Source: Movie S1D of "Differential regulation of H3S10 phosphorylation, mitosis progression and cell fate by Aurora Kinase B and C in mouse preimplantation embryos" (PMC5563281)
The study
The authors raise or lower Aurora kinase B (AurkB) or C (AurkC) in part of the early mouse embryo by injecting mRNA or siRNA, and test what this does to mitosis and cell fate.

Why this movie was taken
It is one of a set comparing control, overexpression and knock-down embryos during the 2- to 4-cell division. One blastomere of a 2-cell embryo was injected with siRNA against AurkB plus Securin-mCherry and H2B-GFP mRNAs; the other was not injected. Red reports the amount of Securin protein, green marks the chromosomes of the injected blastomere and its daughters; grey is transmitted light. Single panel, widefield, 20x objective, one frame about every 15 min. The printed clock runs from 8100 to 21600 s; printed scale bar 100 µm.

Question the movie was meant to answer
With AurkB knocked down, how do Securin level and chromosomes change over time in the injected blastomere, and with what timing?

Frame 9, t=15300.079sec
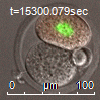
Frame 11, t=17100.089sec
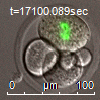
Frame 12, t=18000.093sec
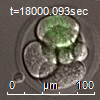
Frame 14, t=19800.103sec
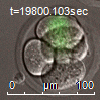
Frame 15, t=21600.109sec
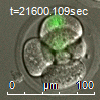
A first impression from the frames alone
The last compact chromosome bar turns by roughly 60 degrees, and its new long axis runs along the later daughter-to-daughter axis. Seen: the H2B mass keeps one oblique orientation, roughly along the cell's long axis, from 11700 to 16200 s. At 17100 s it is a narrower bar lying across the cell's long axis, with dense ends and a slight waist. From 19800 s the two H2B centres lie one above the other along nearly the same direction as that bar, on either side of the new boundary. Established: an edge-on metaphase plate should separate its chromatids at right angles to its length. Inference: there are three readings. (a) The frame may show early anaphase, with two chromosome sets still connected along the bar. (b) It may be a true plate whose spindle turned late to follow the cell's long axis, after which the daughters rotated in 3D. (c) The sister's cleavage in the same interval may have rolled the whole cell. Reading (a) would move chromosome separation before 17100 s, while a trace of Securin may remain. It would also make the bridge-like middle relevant to AurkB loss. The notes call the bar a plate and do not discuss the mismatch between its axis and the division axis.

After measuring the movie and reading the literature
Chromosome bar turns suddenly just before cell division
In one mouse embryo cell with Aurora B knocked down, the chromosome mass turned by about 60 degrees within 15 minutes before division, while the neighbouring cell divided; its shape fits a normal plate seen edge-on better than chromosomes already separating, though a steeply tilted separation cannot be excluded.

First, the limits: this is one embryo, the deciding test (z-sections with spindle labels) cannot be run, and one form of the first reader's anaphase reading survives.

Before division, chromosomes line up as a plate and the two sets should leave at right angles to it. Here the last bar points along the later daughter axis instead.

The observation holds in 1 of 1 siAurkB embryo. The H2B mass keeps 155-160° from frame 6 to 10, then lies at 96°, a 58° step; in five other movies 0 of 64 steps reach 30°. It becomes longer and narrower. The daughters lie at 96-107°, whereas in the two other divisions that can be fitted they lie 94° and about 73° from the plate. The new bar is 47° from the cell's long axis, oblique rather than across.

Meaning is less certain. The simplest picture is a plate that turned to be seen nearly edge-on. Its length matches control plates, and a comparable waist occurs in control metaphase two frames before separation. The mass shrank rather than spread. Two sets separating in the image plane would leave a deep gap in simulation, mid/end 0.12-0.14 against 0.84 measured. Against this picture, the bar is thicker than control plates, the waist appeared only now, and the daughters' position needs a further rotation in depth. A steeply tilted separation with already shrunken sets reproduces the measurements closely.

Axis agreement is weaker than it looks: the daughters appear close and blurred, so they probably lie mostly above one another. Modelling shows a spherical shell favours a tetrahedron.

The sister cleaves in the same interval. In-plane roll of the cell is not the cause: a granule test that recovers imposed rotations finds about 20° in the opposite sense. Its weaker correlation leaves tilt in depth open. In the AurkC-KD embryo a sister cleaves while the plate moves 4° or less per frame, so a general effect of sister cleavage is not supported.

The paper prints this embryo in Fig. 1F; neither Fig. 1, Fig. S1, Fig. S2 nor the passages read treat its orientation. Extensive metaphase-plate rotation is published for mouse ES-cell colonies. I judge this a single instance of plate reorientation (62%), with inclined anaphase the main rival (30%). Nothing ties it to AurkB: group division time and division order look like control.

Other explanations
(a) Anaphase already under way, about 30%. For: bar and daughter axes agree within 0-11°; no 58° spindle turn is needed; Securin is near floor (R-B 27, then 18.5-20), though late plates elsewhere reach that too. A steeply inclined anaphase (58° tilt, 12 µm sets, 19 µm apart) simulates L 22.6, W 11.7, mid/end 0.77, sharpness 0.205, against 22.3, 11.0, 0.84, 0.212 observed: not excluded. Against: in-plane or 30° tilted separation is contradicted in the same simulation; sets must already have shrunk from about 20 to 12 µm. A chromatin bridge is neither needed nor shown.
(c) In-plane roll of the whole cell as the cause, about 2%. The text-free granule test recovers imposed turns of -58, -30, 20 and 58° within 3° (r about 0.8). For frames 10-11 it gives +20°, opposite in sense (r 0.48; runner-up 0.36; -60° only 0.09). Against over-reading: the drop from 0.77 (frames 9-10) means granules reshuffled or the cell tilted in depth; frames 7-11 gave 0°. Tilt in depth is not excluded and may be part of (b).
(d) Artefact (clock text, drift, defocus, threshold), about 3%: threshold-independent, sharp, clear of text.
Remaining 3%: other.

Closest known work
Nearest, opened: PMC8349555. 3D H2B tracking in mouse ES-cell colonies: metaphase plates rotate extensively, damped 10-15 min before anaphase inside colonies but not at the periphery. Same: late plate rotation in cells with unequal contacts. Left as new: one 2-cell blastomere, a single large step, coincident with sister cleavage.
PMC5062000 (opened): review; mouse second cleavage can be meridional or equatorial; no late plate turn in passages read.
PMC7864451 (opened): simulations; a spherical shell drives four cells to a tetrahedron. Model only.
PMC10965688 (opened): Securin destruction in 2-cell embryos starts at NEBD, uncoupled from spindle completion, so low Securin does not date anaphase.
PMC6811537 (opened): in tetraploid mouse blastomeres two spindles rotate towards each other and fuse; not whole-plate turning in diploids.
PMC5319837 (abstract only): ascidian spindles align with the apical long axis at metaphase.

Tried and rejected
First granule test included the clock text and gave a false 4°; replaced by a text-free version with imposed-rotation controls and a null pair peaking at 0.27. Outline alone cannot reject anaphase (a check simulation); waist depth rejects only weakly tilted forms. Simulations use assumed disc sizes and blur, so they are guides. Securin level does not discriminate. Green is saturated in raw colour, so chromatin halves were not compared. S3 confocal movies were not opened: different stage and assay.

